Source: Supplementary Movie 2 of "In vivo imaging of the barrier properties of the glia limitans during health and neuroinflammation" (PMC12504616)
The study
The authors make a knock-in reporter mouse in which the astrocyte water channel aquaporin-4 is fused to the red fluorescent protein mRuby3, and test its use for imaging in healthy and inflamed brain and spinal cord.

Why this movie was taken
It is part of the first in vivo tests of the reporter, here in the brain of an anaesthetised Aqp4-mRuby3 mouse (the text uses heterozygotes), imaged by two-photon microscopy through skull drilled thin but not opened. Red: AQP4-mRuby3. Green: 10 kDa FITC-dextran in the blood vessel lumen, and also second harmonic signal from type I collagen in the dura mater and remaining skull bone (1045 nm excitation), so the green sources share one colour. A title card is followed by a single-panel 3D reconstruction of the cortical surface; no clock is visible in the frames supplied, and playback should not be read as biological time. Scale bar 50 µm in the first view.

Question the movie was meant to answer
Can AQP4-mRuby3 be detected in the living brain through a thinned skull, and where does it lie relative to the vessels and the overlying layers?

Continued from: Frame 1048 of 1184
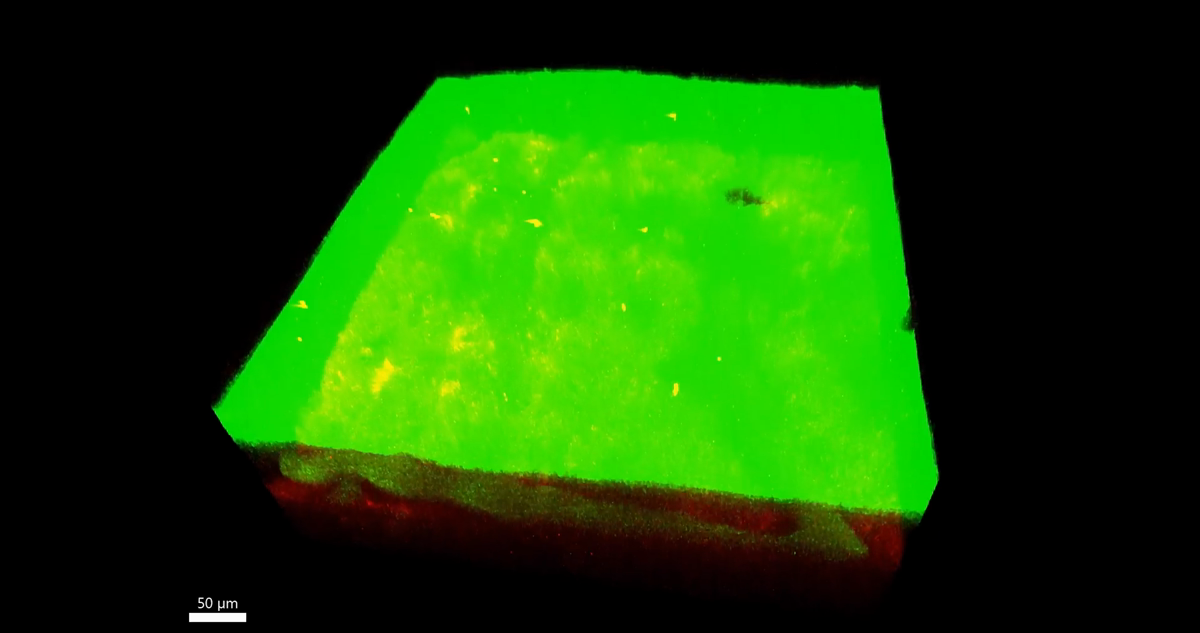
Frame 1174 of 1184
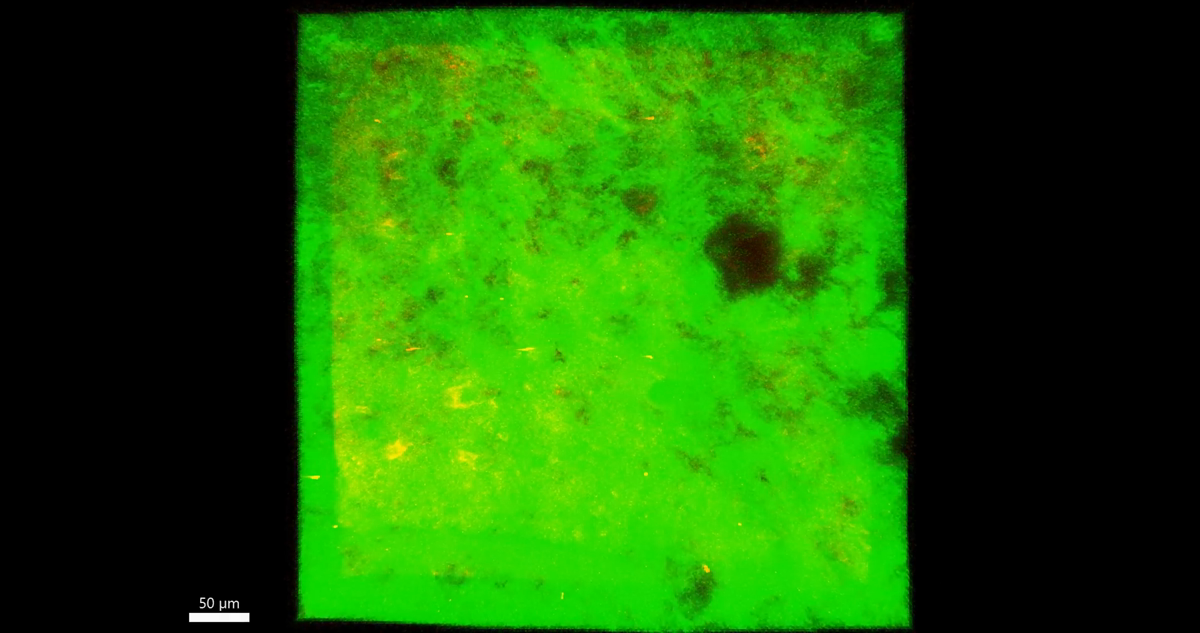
The cortex is unchanged at the end: endfeet lie below a collagen cover of uneven density, viewed first at a steepening angle and then from nearly straight above. Turning opens the large gap to roughly 30–40 µm; with the view then held, it widens to about 60 µm and smaller gaps emerge as the collagen signal dims, most simply because its display is scaled down. Saturation had therefore hidden the smaller gaps and narrowed the large one. The flecks stay put, which argues against the outer layer being pared away again.

Where collagen is sparse, AQP4-mRuby3 shows more purely, as expected for a deeper source. Three bright AQP4 patches, one C-shaped, sit where the isolated entry points did, so they are probably perivascular sheaths seen end-on; another arc and a ring match other capped branches. Duller AQP4 bands follow the pial trunks. The large gap remains nearly AQP4-free, and the sheet and a trunk beneath it were also dim once the collagen was removed, so it probably contains light-blocking material such as marrow or blood, rather than opening a clear window onto endfeet. Overall, the reporter is detectable through the coverings, in a superficial sheet that probably continues around penetrating vessels.

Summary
Astrocyte endfeet form a superficial glia limitans beneath the pia, and similar endfeet ensheathe vessels entering the cortex. The movie shows one unchanging volume from several angles. With no clock, frame numbers mark viewing order, not biological time.

From above, collagen of dura and residual bone masks AQP4-mRuby3 in the merged view, although its signal passes through (frame 178). Edge-on, AQP4 forms a shallow, scalloped sheet beneath a dim meningeal gap, its signal fading with depth (229–298). Digital removal of the collagen reveals dextran-filled pial vessels along the sheet (400). AQP4 caps several branches; at three that the authors isolate, it forms collars around lumens (413–670). Hiding and restoring each channel shows blood continuing through the collars and AQP4 continuing, somewhat dimmer, beneath the main trunk (676–838). From the side, the branches curve downward with AQP4 along them, while the trunk nests in the sheet (898). The wider volume and its lid are then restored (1024–1027), ending from above (1174). From other work, AQP4 lets water cross endfoot membranes rapidly; no flow was measured here.

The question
The movie answers clearly that AQP4-mRuby3 can be detected in a living brain through thinned skull, and that it lies below the dura: the sheet stays separate from collagen in side views (229, 298, 1027). Its relation to vessels is answered partly. Pial trunks lie along or nest in the sheet, largely uncovered on their exposed side (400, 838, 898), while AQP4 borders the lumens of three entering branches (670, 727). Continuity from superficial to perivascular glia limitans is probable (898). Brightness is not a fair map of AQP4 amount: both AQP4 and dextran dim below the large collagen gap, and AQP4 dims under and beside pial trunks, probably as shadows (413–479, 838). Surface blood is known to cast such shadows (PMC4332216). The vessel wall is unlabelled, deep sheaths fade, and collagen shares the dextran channel. Without an untagged control, the movie alone cannot exclude some autofluorescence.

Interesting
First, endfeet seem to enclose vessels gradually: pial vessels settle into grooves, and a lip bridges the thickest branch (574, 838, 898). This could be a structured boundary between subpial and perivascular compartments. Moderately sure; electron microscopy with pial and basement-membrane labels could test it.

Second, AQP4 looks brighter at entry collars than in the sheet (547–727). This could mean local enrichment favouring water exchange, but looking along stacked membrane could explain it. Low confidence; compare AQP4 per membrane area with a uniform astrocyte membrane marker, then test α-syntrophin loss, which from other work removes most perivascular AQP4 (PMC5406442).

Third, the thinnest branch has a narrow dextran neck where its AQP4 collar begins (727). It could be a sphincter-like constriction or simply a bend, taper or weak signal. Low confidence; image vessel diameter and flow with a mural-cell reporter during sensory stimulation, and identify arterioles and venules by flow direction.

